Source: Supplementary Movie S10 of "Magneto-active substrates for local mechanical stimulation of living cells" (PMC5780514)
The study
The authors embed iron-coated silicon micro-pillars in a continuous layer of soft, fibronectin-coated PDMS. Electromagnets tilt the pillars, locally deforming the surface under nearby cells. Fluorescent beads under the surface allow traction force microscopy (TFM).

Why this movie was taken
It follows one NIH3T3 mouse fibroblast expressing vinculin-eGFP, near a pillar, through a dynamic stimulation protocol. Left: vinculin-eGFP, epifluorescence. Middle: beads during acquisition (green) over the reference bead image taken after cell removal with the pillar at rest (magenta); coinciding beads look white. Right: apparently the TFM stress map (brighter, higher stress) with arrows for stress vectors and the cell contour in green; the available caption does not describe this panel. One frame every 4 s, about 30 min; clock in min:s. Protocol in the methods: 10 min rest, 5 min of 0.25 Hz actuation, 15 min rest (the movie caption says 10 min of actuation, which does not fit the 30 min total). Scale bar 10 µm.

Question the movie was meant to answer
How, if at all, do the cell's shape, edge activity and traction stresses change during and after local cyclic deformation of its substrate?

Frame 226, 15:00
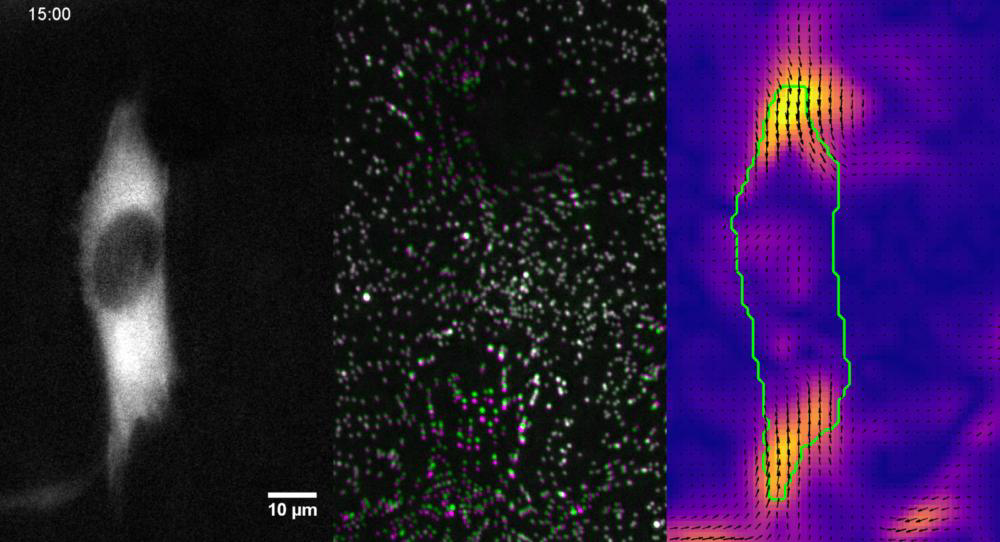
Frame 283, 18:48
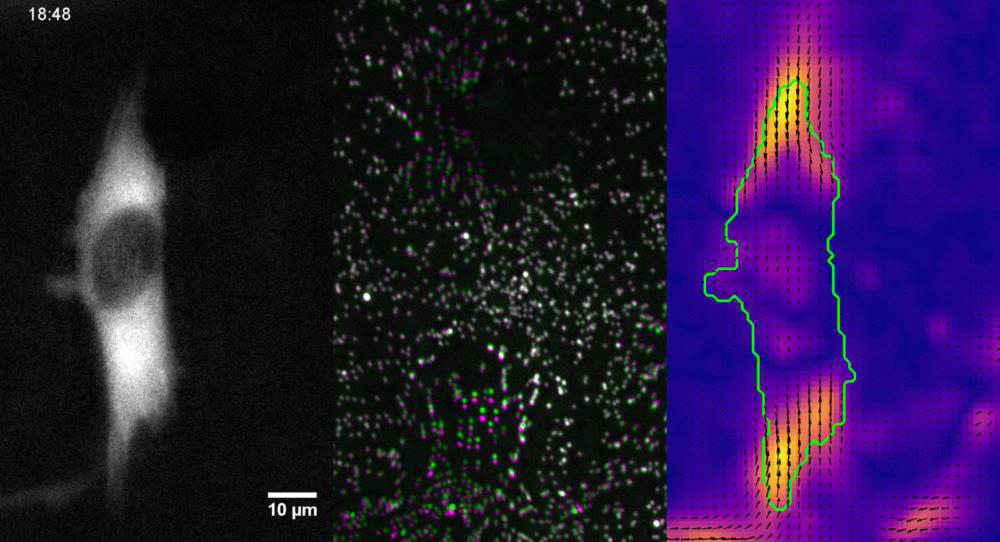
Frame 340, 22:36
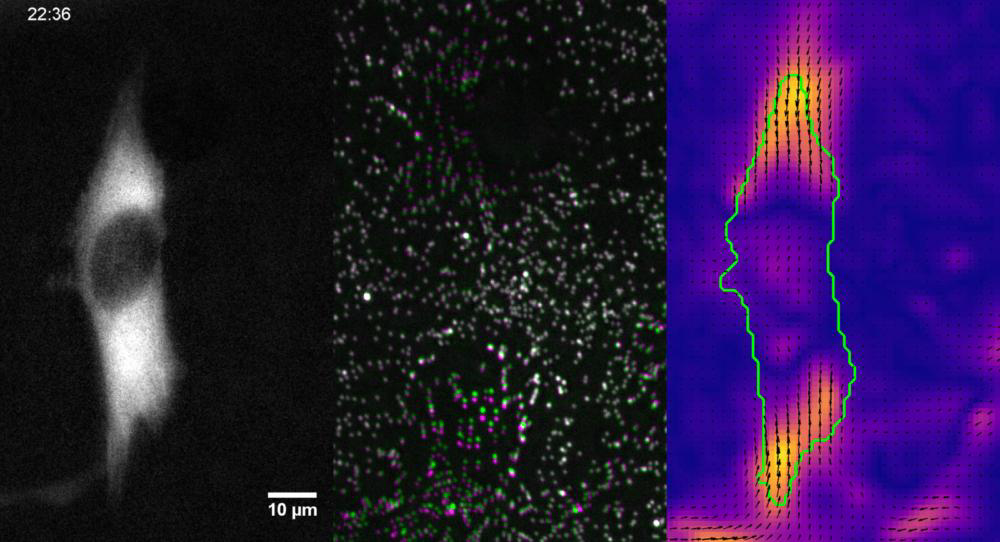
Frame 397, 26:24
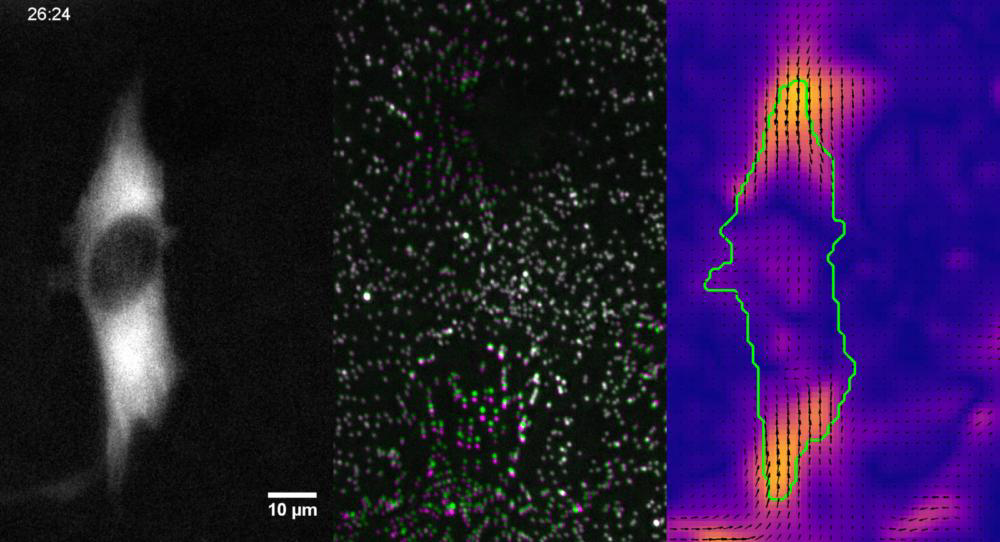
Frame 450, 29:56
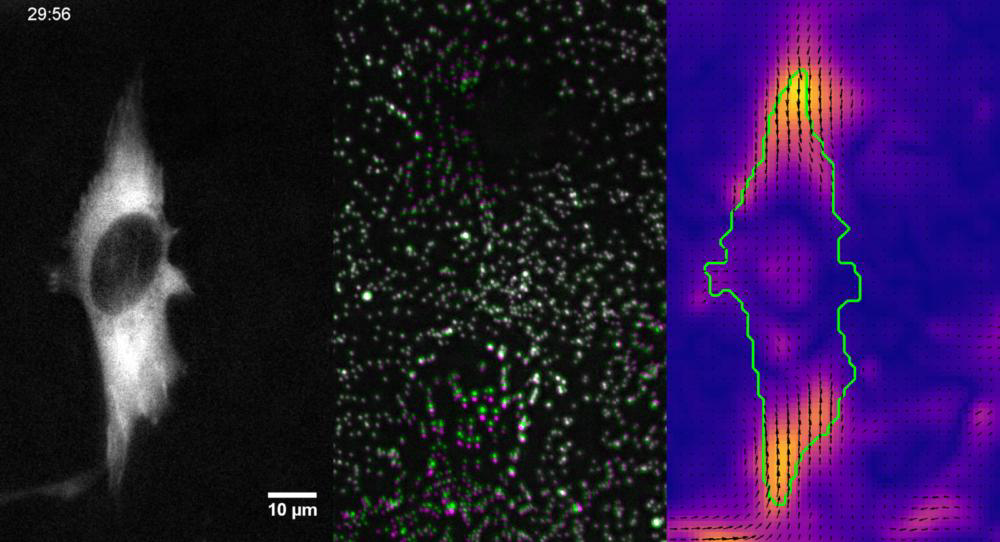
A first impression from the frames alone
Side processes form as near-mirror pairs across the nucleus, in the same order on each side. Seen: on the flank away from the pillar a small spike is clear by 15:16 and a larger process just below it grows from about 16:30. On the pillar-side flank a small process starts at about 24:00 and a larger one just below it from about 27:24. At 29:56 the two larger processes lie almost opposite each other at the level of the nucleus, and the two smaller ones form a roughly matching pair above. No such processes were present during the first ten minutes. Inference: the order and axial level repeat on the second flank after roughly 9-11 min. Protrusion may be permitted at a set position along the cell, such as the low-traction zone beside the nucleus or a transverse actin structure, rather than at random edge sites. The processes also point roughly along the direction of imposed shear, whereas established work on uniform cyclic stretch usually reports alignment away from the stretch axis. Chance is possible with only four processes.

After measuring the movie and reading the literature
Fibroblast side processes: real, but pairing unproven
After a patch of its substrate was rocked for five minutes, one fibroblast grew small processes first on one flank and later on the other, but with only two left-right pairs in one cell their mirror arrangement cannot be told from chance.

This concerns one cell in one movie, with four processes. Pairing could not be tested in other cells, nor any transverse structure, because no such recordings are available.

The fibroblast lies nearly upright, tilted about 7°, with the pillar to its upper right. For ten minutes its right flank beside the nucleus is smooth. Its left flank has small spikes from frame 1, two of them bordering a notch that advances about 1.6 µm before any actuation.

Then four processes appear. On the left, a small upper spike is established by 15.2 min, possibly begun during actuation, and a large lower process starts at about 16.4 min from the former notch. On the right, a small upper process swells slowly from about 20 min and is clear by 24; a wedge below it starts at 27-28 min. Focus softened from 10 to 28 min, but the wedge is visible before focus recovered. The events are real, with the upper first on 2 of 2 flanks.

The mirror pairing is not established. At zero tilt the lower pair matches within 0.4 µm and the upper misses by 2.6; at the measured tilt the upper matches within 0.5 µm and the lower misses by 3.3-4.4. An intermediate axis of 2° brings both within about 1.7 µm, which favours pairing. Two sites dropped at random beside the nucleus match as well in 7-38% of trials over 0-7° of tilt. Widening to the whole flank gives 1-7%; range and axis were free choices made after the pairs were noticed. Three of seven late edge-gain sites have no partner. Delays are about 11 min for the lower pair and about 5-9 for the upper, and the lower partners differ in brightness and form.

Falling traction accompanies one of four sites, the left upper, though that fall began before actuation. The right flank has uniformly low stress that picks out neither of its sites. Direction along imposed shear cannot be separated from simple outward growth.

The source paper names the first left process and plots the later right-hand ones as unmarked streaks in Figs 6B and S8A. About half of its 16 stimulated cells exceeded controls; whether stimulation caused these four processes is untested here. It does not mention pairing, nor did my searches find it. Lateral protrusions of elongated fibroblasts are known on suspended fibres.

I infer separate local events in this cell, one at an already active site, with a probably coincidental symmetry.

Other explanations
1. A cross-cell structure sets paired sites. For: both pairs within about 1.7 µm at a 2° axis. Against: mismatch of about 3.3-4.4 µm in the lower pair at the measured tilt, unequal lags, different shapes. Untested: no F-actin or microtubule channel. About 5%.
2. Low or falling traction permits protrusion. For: displayed stress is low at 4 of 4 sites; at 1 of 4 (left upper) it fell from index 74 to 52 to 28, matching ROI 2 in Fig. 6C. Against: ROI 2 was already declining before actuation; the right flank is uniformly low (3-19 of 255) over rows 220-340 before and after, with no change at its two sites. It may explain a region, not pairing. About 15% as a contributor.
3. Defocus or refocus artefact. Against: outline gains of 3-9 µm, and the right lower process precedes the refocus. Affects timing and width. About 2% for existence.
4. Direction set by imposed shear. Untestable here: the processes point along the edge normal, which is also near-horizontal. About 3%.

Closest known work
Nearest: PMC5780514 (source, opened): same cell; first process named, later ones plotted. Left over as new: only the pairing and repeated order, which I do not find established.
PMC7374753 (passages opened): lateral protrusions perpendicular to elongated fibroblasts, from ruffles and actin waves. Differs: suspended fibres, no cyclic deformation, no mirror pairing in the passages read.
PMC6299284 (passages opened): fibroblast traction on stretch and release. Differs: no side processes in the passages read.
PMC13279283 (passages opened): cross-cell Rac-Rho coupling. Differs: concerns contraction opposite a protrusion.
PMC4167701 and PMC2910478 (openings only): lateral filopodia, lamellipodial cycles.
Eight searches (18-22, 26-28; titles and abstracts, open papers only) found no report of mirror-paired processes across the nucleus.

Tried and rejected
- Nucleus segmentation failed in many frames; replaced by template correlation.
- Edge threshold at 15% fails where the nucleus meets the right edge; 6% used, which widens dim processes.
- Row 234 for the left upper site gives a 0.6 µm match and p about 0.001-0.01, the strongest figure for pairing. Rejected because the stable peak is at rows 239-245.
- My first statement that both pairs never match was too strong: the axis scan shows 1.7 µm at 2°.
- Regional clustering, counted as 4 of 4 beside the nucleus, gives p 0.008-0.05. Not used, because the same scan finds 7 gain sites, 3 elsewhere.
- Traction as site predictor: no local minimum at the right-hand sites.
- Movie S9 as control: unsuitable.

